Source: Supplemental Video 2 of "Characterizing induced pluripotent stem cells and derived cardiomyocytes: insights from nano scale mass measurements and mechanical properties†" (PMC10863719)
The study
The authors use atomic force microscopy (AFM) to measure the elasticity and mass of single human induced pluripotent stem cells (line SKiPS-31.3) and cardiomyocytes derived from them. For mass, a hollow microfluidic cantilever with a 4 µm aperture at its tip holds a cell by suction, and its resonance frequency is recorded with and without the cell.

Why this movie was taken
It documents one handling step of the mass measurement, in which positive pressure is applied through the cantilever. Detached, singularized live cells are in culture medium in an uncoated glass-bottom dish. The cells are probably iPSC-derived cardiomyocytes (about day 173), as in the related figure, but the video legend does not say. Single panel, microscope view with the cantilever entering from the top. No fluorescent marker is described; the green colour is not explained. The paper describes the sequence as real-time; no clock or scale bar is visible in the supplied frames.

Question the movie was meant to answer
What happens to the cell and the cantilever when positive pressure is applied, and is any cell attached at the end?

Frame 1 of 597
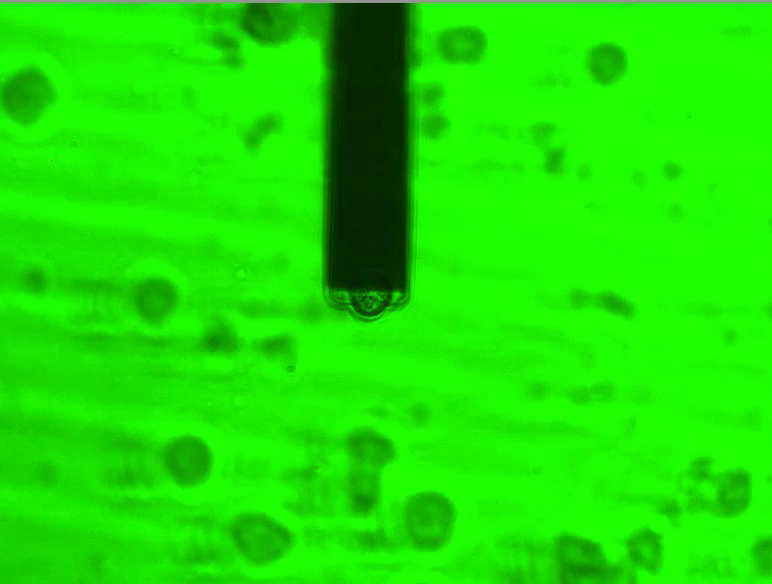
A single detached human cell, probably an iPSC-derived cardiomyocyte, appears to be held at the tip of a hollow cantilever. Its rounded, granular edge bulges past the tip in sharp focus, and a faint outline continues over the shaft. The other cells are blurred, so the held cell is probably lifted clear of the dish floor, where its neighbours rest.

Most of the intact neighbours are rounded, as expected once cells lose their grip on matrix and on each other and tension in the actomyosin cortex pulls them toward a sphere. The smaller irregular bodies are probably fragments or damaged cells.

The cell is wider than the 4 µm aperture, so suction can press its membrane against the opening while the cortex resists being drawn in. The cell's added mass lowers the cantilever's resonance frequency, and comparison with the empty cantilever gives that mass. Positive pressure should push the cell off, unless its membrane has stuck to the tip or part of it has been drawn inside. The test is therefore whether capture is reversible and leaves the tip clean. For now the cell is seated with a smooth, unbroken visible margin; this view cannot show the pressure, the seal or whether the cell is viable.

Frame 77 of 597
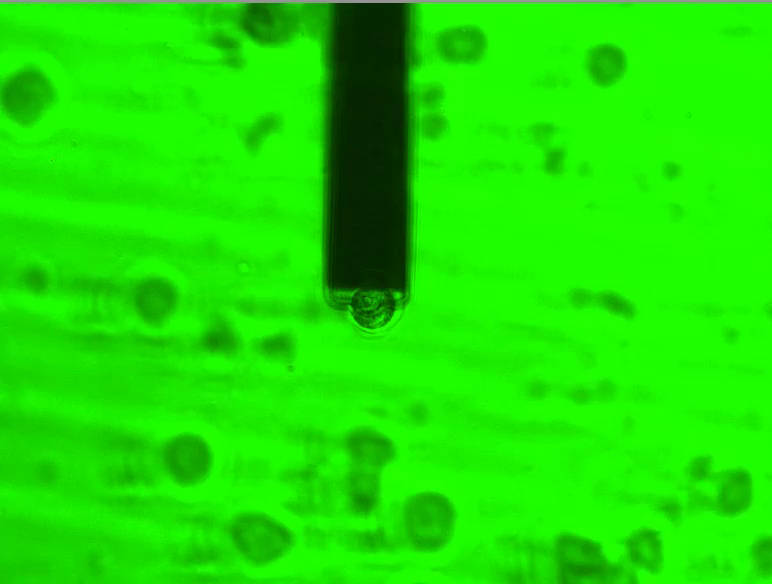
The held cell has begun to come off its seat: after staying essentially still through frame 76, its body slid outward by roughly a quarter of its diameter in a single step at frame 77. More of the granular, rounded cell now shows beyond the tip, at about the same width, so it has shifted as a whole rather than swollen or pushed out a bleb. The faint ring around it is probably an optical fringe.

The cantilever and the resting neighbours have not moved, so the force acts locally on this cell. Positive pressure is the likely cause, with fluid leaving the aperture and pushing on the membrane pressed against it. The late, quick shift could mean that pressure had just been applied, or that a weak membrane-to-tip contact had just yielded; the frames cannot separate these.

The visible margin remains smooth, with no obvious tear or tether. The cell still overlaps the tip, so it is displaced but not yet clearly free.

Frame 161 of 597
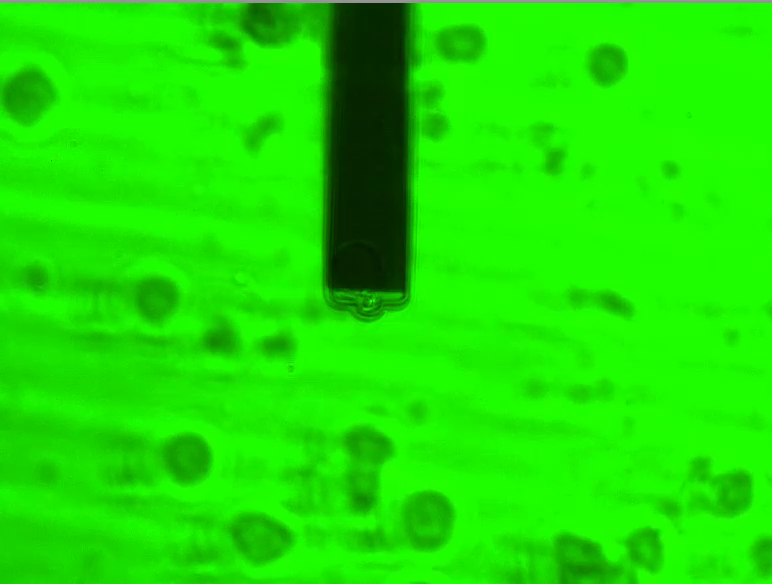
The cell has left its seat at the tip but has probably not left the cantilever. It travelled round the end in steps: at frame 82 it had swung toward one corner, still bulging beyond the end; at frame 90 it wrapped that corner as a dark curved edge; and by frame 94 it lay over the shaft just inside it. By frame 107 a faint round outline, slightly wider than the cell had been, lies further along the shaft and across its midline, and it stays near there through frame 161. This is most likely the same cell, now on the underside facing the objective: it blocks little of the view because the opaque shaft already does.

Outflow from the aperture probably broke the membrane's contact there and rolled the cell around the corner; a cell that moves more than its own width this easily was only loosely held along the way. Its later stillness suggests that it then sticks nonspecifically to the cantilever surface, although weak trapping by local flow, or resting free just beneath the shaft, is possible. In other work on suction-held mammalian cells, sticking to the cantilever could not be entirely prevented even with an anti-fouling coating (PMC3527581). Release from the aperture is therefore not yet release from the device, and a cell still attached would keep adding mass.

The small projection left at the end keeps a constant shape, so it is probably the cantilever's own tip rather than torn membrane.

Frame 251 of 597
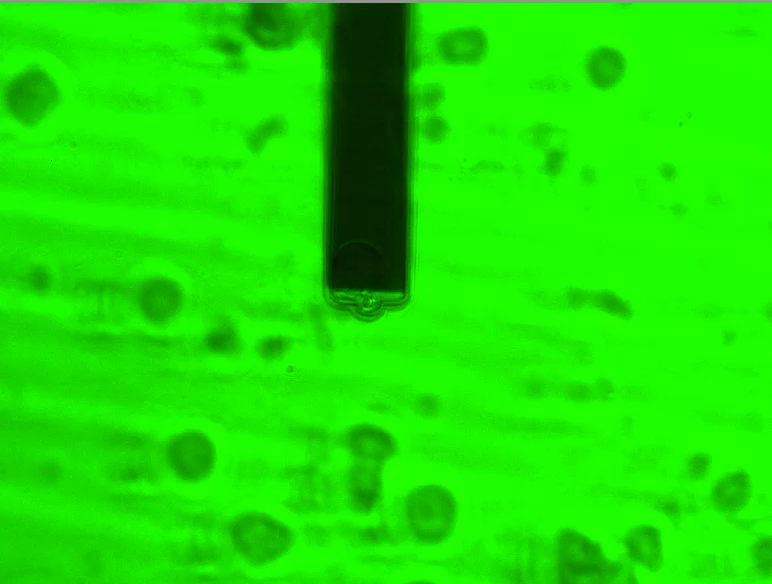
The cell still appears to be stuck to the cantilever. Its faint round outline keeps the same size and place on the shaft, while nothing resembling a released cell appears beyond the tip. It shows no sign of rolling, swelling or rupture, so its membrane and cortex are probably under little changing load.

The surroundings move a little. Neighbouring rounded cells shift by only a small fraction of their width, while a thin body, probably debris, separates from a fragment beside the tip and drifts slowly toward the cantilever. Small bodies with little or no adhesion follow weak currents more readily than cells settled on uncoated glass.

That drift runs toward the tip, not away from it, so it gives no sign of a strong outward jet there, although the debris may lie at another depth. Together with the cell's stillness, this favours nonspecific adhesion over trapping by flow. The applied pressure remains unseen, so the frames cannot tell whether the cell is resisting sustained outflow or the pressure has dropped.

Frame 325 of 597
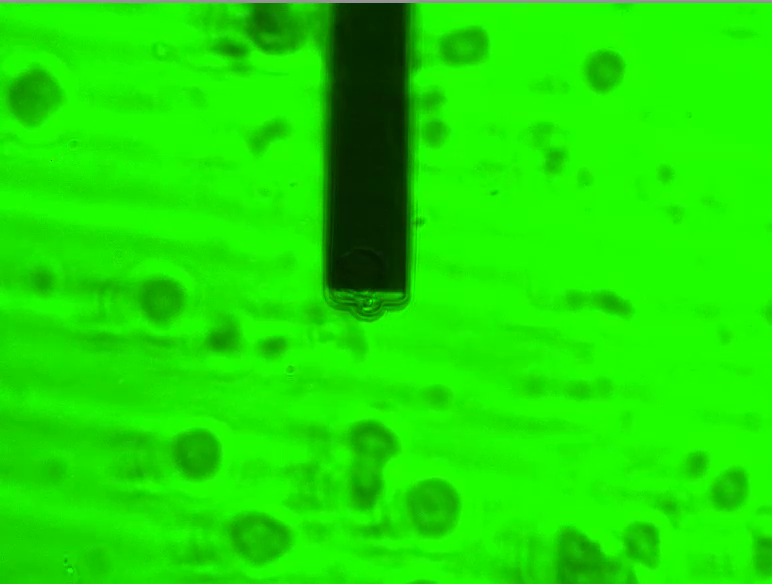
The cell remains on the cantilever but has started to slip. Its outline kept its place until frame 283, then advanced toward the tip in small steps from frame 287, reaching roughly a sixth of the cell's width by frame 325 and looking less evenly round. It has probably slipped or rolled slightly about its contact, with some adhesive links to the surface yielding while others hold. The outline is faint over the opaque shaft, so a small change in focus or height could mimic part of this. No membrane tear, bleb or free cell is visible.

Several rounded neighbours and fragments have also crept a small distance, many of them roughly toward the tip, while the thin debris keeps drifting beneath it. They are evidently only loosely settled on the uncoated glass. The cell on the shaft moves toward the tip as well, so the same weak inward flow may be carrying it, which would mean that its hold on the surface is weak. Nothing is swept outward, so a strong sustained jet along the dish floor seems unlikely.

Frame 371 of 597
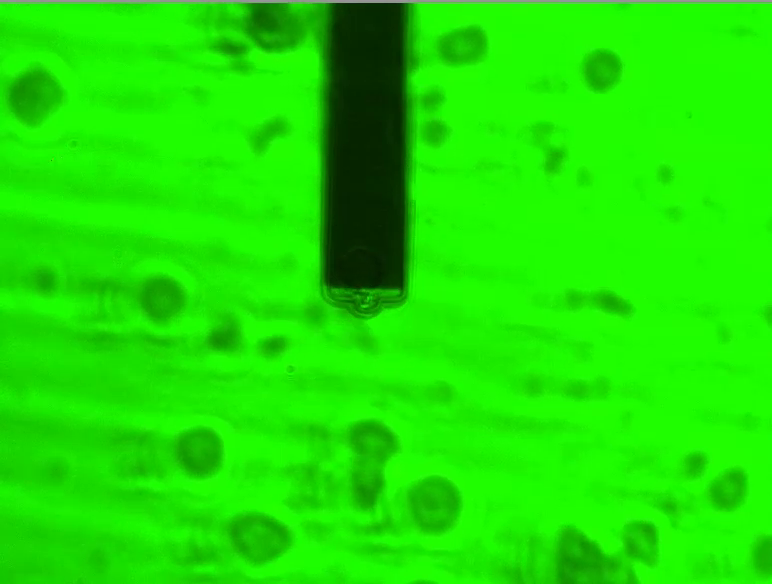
The cell remains on the cantilever, and its slip has nearly stopped. Between frames 325 and 363 its faint outline gains only a few percent of its width, mainly toward the tip, and it looks somewhat rounder. Either the remaining contacts hold, or the weak force that was moving it has faded; cortical tension keeps the body near-spherical.

Between frames 363 and 371 the cantilever shifts sideways by a few percent of its width while its neighbours stay almost still. The outline shifts the same way, and also falls back slightly from the tip. That step strengthens the case that the cell rides on the device rather than lying on the dish below, although it may also have slipped a little. The cantilever was perhaps repositioned or slightly deflected; neither the cause nor any pressure change is visible.

Several loosely settled neighbours still creep slightly inward, again giving no sign of an outward jet sweeping the dish floor. No cell appears free beyond the tip, so any pressure acting now has not completed release.

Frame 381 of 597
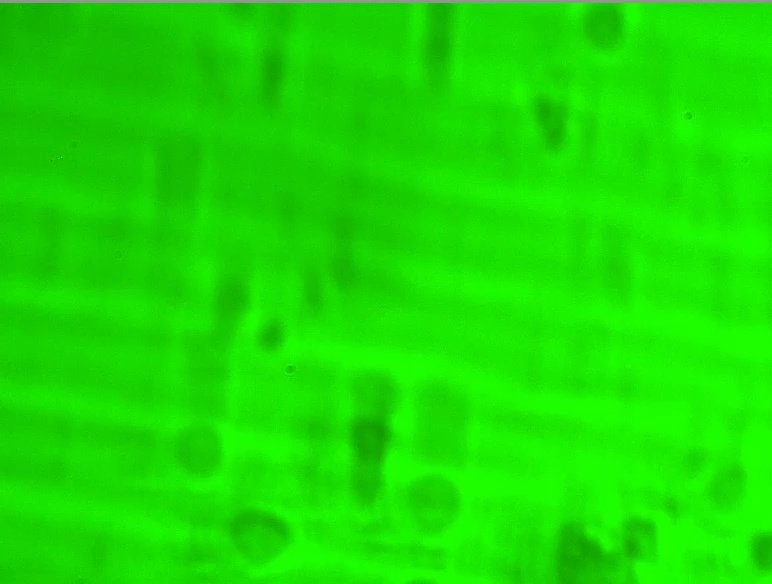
The held cell has probably left the view together with the cantilever, still attached to it. Between frames 371 and 381 the whole shaft disappears, most likely withdrawn or lifted well out of the field. No rounded cell stands out where the tip had been, as might be expected had it been dropped there, but the blur could hide one, so its release is neither shown nor excluded.

The neighbouring cells and fragments appear displaced and drawn out into streaks along the shaft's long axis, toward where the cantilever entered, some with fainter images still at their former places. Cells and debris of very different sizes smear in the same direction, and far faster than their earlier creep. That fits the dish moving relative to the objective during exposure better than a jet from the aperture, which should spread outward and displace small debris more than large cells. The streaking therefore says nothing about cell deformation or lysis, and whether the cantilever is now clean remains open.

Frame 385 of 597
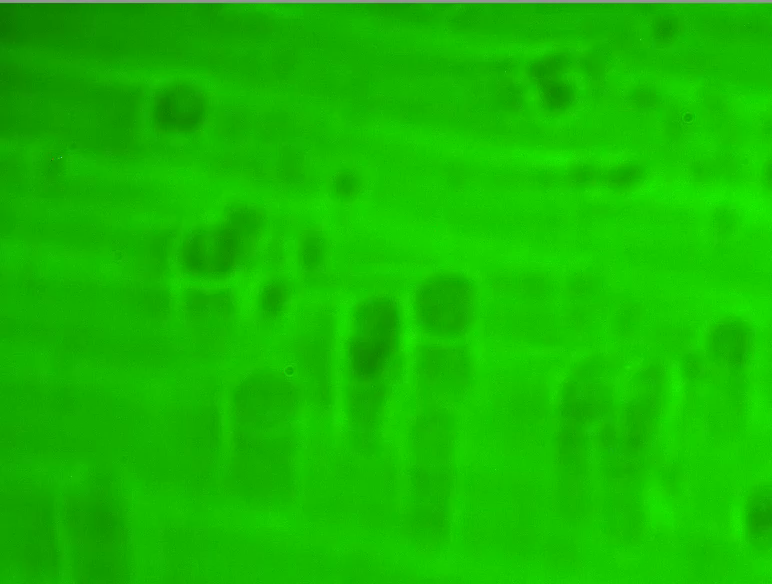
The cells on the dish floor are still being carried together relative to the objective, and none shows a response of its own. Between frames 381 and 384, several recognisable neighbours, including an irregular cluster and a nearby rounded cell, move roughly two to three cell widths in the same direction as before and broadly keep their spacing. A jet would scatter them. Tiny specks that stay fixed in the view are probably in the optical path, supporting movement of the dish.

Even loosely settled cells can travel with the glass, because medium next to the floor moves with it. Their square-ended shapes and trailing streaks are exposure blur, not cortical deformation. Frame 385 nearly repeats frame 384, so it does not show that motion has stopped.

The cantilever remains out of view. No rounded cell here can be identified as the captured one, so whether it was released stays unresolved.

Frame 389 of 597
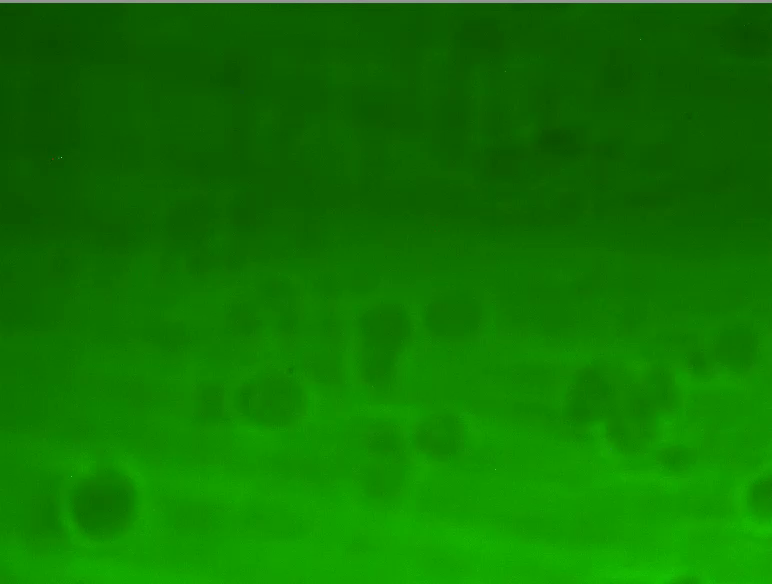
The resting cells have nearly stopped travelling and show no lasting sign of having been pulled. By frame 388 most of the streaks have resolved into rounded bodies within about half a cell width of where they lay at frame 385. Frame 389 repeats frame 388, so it does not show how long the pause lasts. The irregular cluster and several round cells lie about three cell widths nearer the cantilever's entry side than before it left view, and broadly keep their arrangement. This supports the reading of the streaks as motion blur: most of these cells evidently rode with the dish and nearby medium, though intact outlines do not prove viability.

The field is now much darker, most strongly on the side where the cantilever entered, which hides the cells there. An out-of-focus chip or holder probably blocks the transmitted light, although a change in lamp or exposure could contribute; loss of cells or of a cell signal is an unlikely cause. No cantilever tip is recognisable, and none of the visible cells can be identified as the captured one, so its release remains unresolved.

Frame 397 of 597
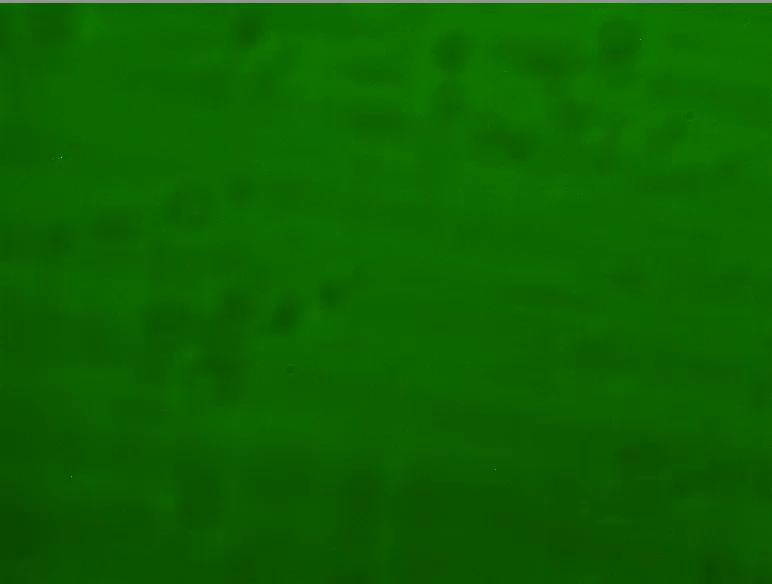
The cells seen before the cantilever left are probably being carried back into view, so the dish has reversed its travel. Several bodies on the entry side, including a vertical pair of small bodies and a round cell beyond them, recur in nearly their earlier arrangement, about one cell width or less from where they lay at frame 371. At frame 389 recognisable cells had lain about three widths away. Tiny specks keep their exact positions, which again points to travel of the dish relative to the objective, not to the cells dispersing or lysing. The match is only moderate, because successive images are blended and the lower cells are smeared.

Several bodies still look round and others form loose groups, as expected for detached cells and fragments resting on uncoated glass. The faint elongated ones are probably smeared by motion or recording, so their shape says nothing about cortical tension.

The darkest region now lies opposite the side where the cantilever entered. This probably means that a shadowing chip or holder has moved relative to the view. No tip is visible, so the captured cell's fate is still unresolved.

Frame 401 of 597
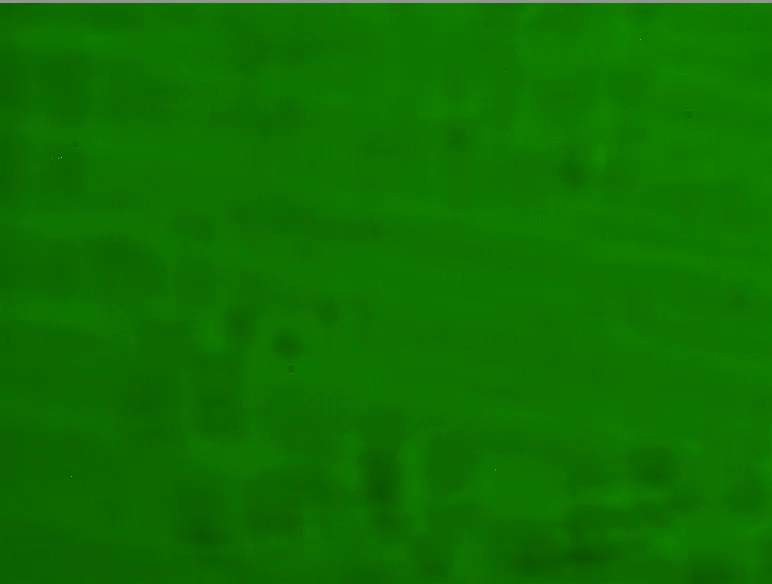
The cells on the dish floor still seem to be carried along passively, with no visible response of their own. A small group of dark, rounded bodies persists from frame 397, displaced by about half a cell width away from the side where the cantilever entered. This continues the return of the earlier patch toward its former place. Individual shifts are slightly unequal and many bodies are blurred, while tiny specks keep their exact positions. Continued travel of the dish relative to the objective explains this best, although motion and compression blend successive positions.

The blocky outlines are probably recording blur, so they say nothing about cortical tension or cell spreading. The long bands running across the field were there before the dish moved and are probably optical fringes, not sarcomeres. More bodies become visible on the side that had been darkest as it brightens, consistent with a shadowing chip or holder moving clear rather than cells newly arriving by flow.

No cantilever or identifiable captured cell is visible, so attachment remains unresolved.

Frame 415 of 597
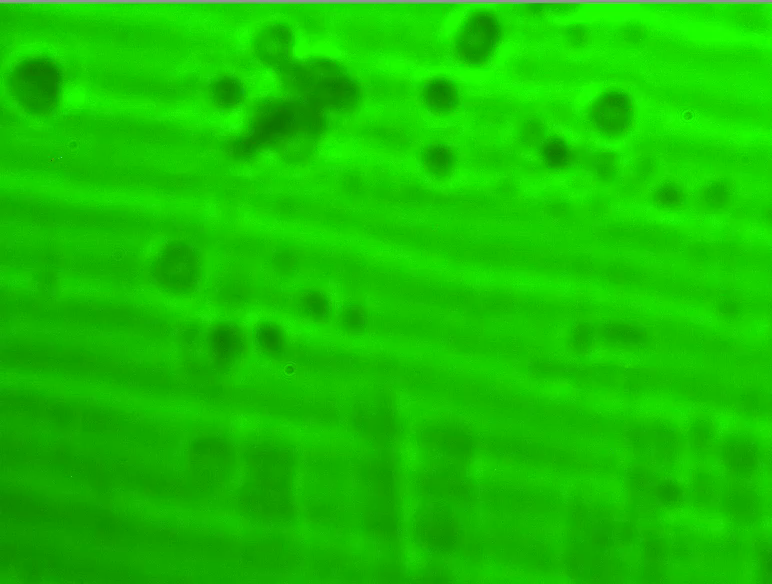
The detached cells in this part of the dish are still rounded and show no sign of spreading or lysis. Cortical tension, with little matrix to grip on uncoated glass, explains this. As motion blur clears, several smooth-edged bodies stand out, alongside smaller dark ones that may be shrunken cells or fragments. An irregular clump is probably cells and debris stuck together, through incomplete dissociation or later aggregation.

This is most likely the patch the cantilever stood over before it left, returned nearly to its former place. An elongated pair, several dark bodies and the round cells on the entry side recur within about one cell width of their positions at frame 371, while tiny specks stay fixed in the view. The clump lies where the shaft had partly covered the floor, so some of it may have been hidden. The brighter field fits a shadowing holder having moved clear.

The long bands persist beside sharper cells and cross the field regardless of them, as optical fringes would. The blocky shapes on the side opposite the clump are probably recording residue.

No cantilever is visible. One of these bodies could be the captured cell, but none can be identified as it, so its release remains unresolved.

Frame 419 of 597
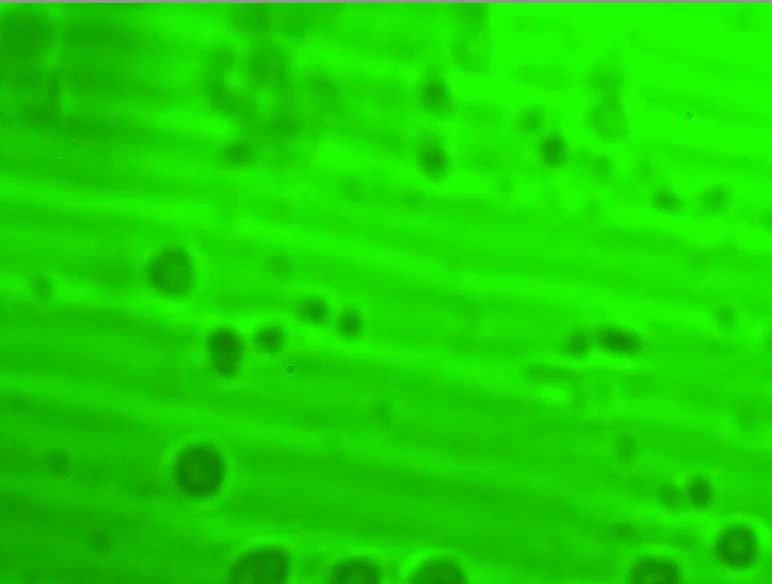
The cells in the middle of this patch have almost stopped travelling, and they keep their rounded shape. A loose group of one larger and four smaller bodies keeps nearly the same spacing, shifting together by well under a cell width, mostly away from the side where the cantilever entered. Any remaining motion is therefore gentle, with little shear between neighbours.

On the side away from the cantilever's entry, several large cells now stand out with smooth, ringed edges. They repeat an arrangement that lay there at frame 371, displaced by about one cell width or less, which strengthens the view that the original patch has returned. Their cytoplasm bends light more than the medium, and the smooth outline fits a taut cortex under an apparently continuous membrane, though it does not prove viability.

The clump and the large round cells near the cantilever's entry have meanwhile lost their outlines. Because smaller bodies among them hold position and the gaps fill with square-edged patches, this is probably recording residue, not dispersal or lysis, although loosely suspended cells drifting off cannot be excluded.

No cantilever or identifiable captured cell is visible, so release is still unresolved.

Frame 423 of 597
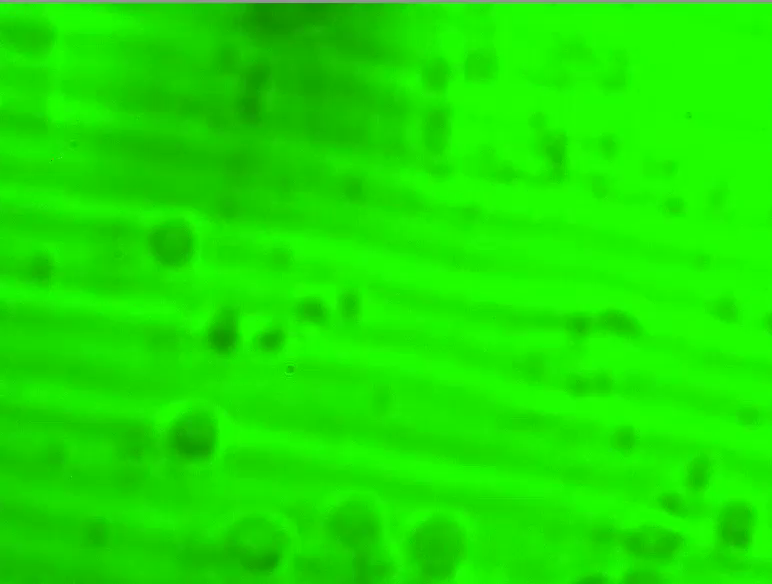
The resting cells are being carried again, now toward the side where the cantilever entered, so the near-stop at frame 419 was only brief. By frame 422 the large rounded cells have shifted by roughly half to nearly one cell width in that direction, while tiny optical specks stay fixed. This fits renewed travel of the dish relative to the objective. Frame 423 is nearly identical, which does not prove that the motion has stopped.

Several smaller bodies shift less than the large cells. Drift in the medium or different heights could cause this, but blended successive images probably contribute. The softer, uneven edges have the same explanation, perhaps with a slight focus change, so they do not show cortical relaxation or membrane damage.

A dark, diffuse patch has appeared at the cantilever's entry side. It may be an out-of-focus chip or holder, but no tip is recognisable. No cell can be identified as the captured one, so its release remains unresolved.

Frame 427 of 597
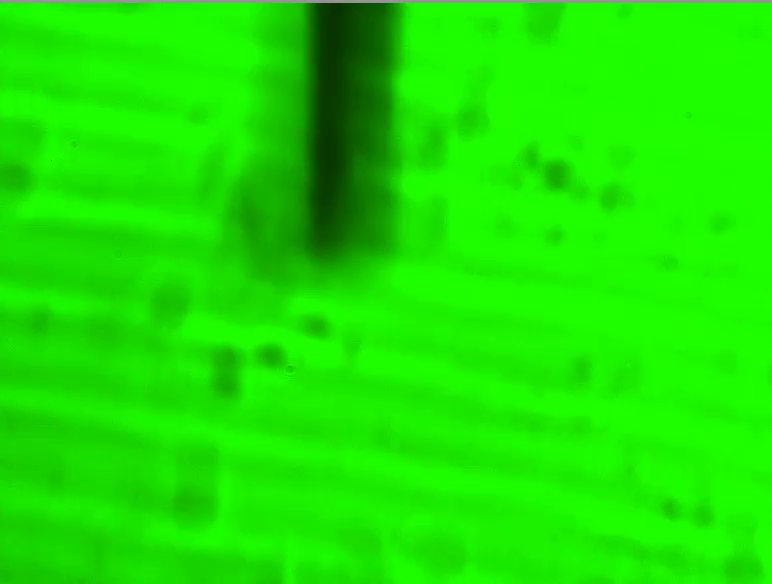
The cantilever is back over the dish floor by frame 426, still out of focus, and it cannot yet be read for an attached cell. A diffuse, rounded bulge flanks the shaft near its end. The bulge is most likely the clump of cells and debris seen at frame 415, which lay on this flank and would have been carried about this far with the patch. A cell still stuck to the shaft, or a doubled image of the tip, is less likely but not excluded, since no distinct cell margin is visible. Whether adhesion survived the withdrawal therefore stays open.

The dark patch at frame 423 was probably the approaching cantilever rather than the chip or holder.

The large resting cells have shifted by slightly more than one cell width away from the cantilever's entry side, reversing their last movement. Smaller bodies appear to shift less, partly because successive images are blended. Dish repositioning explains this better than an outward jet, as cells far from the tip move too. Their faded outlines fit blur, not lysis.

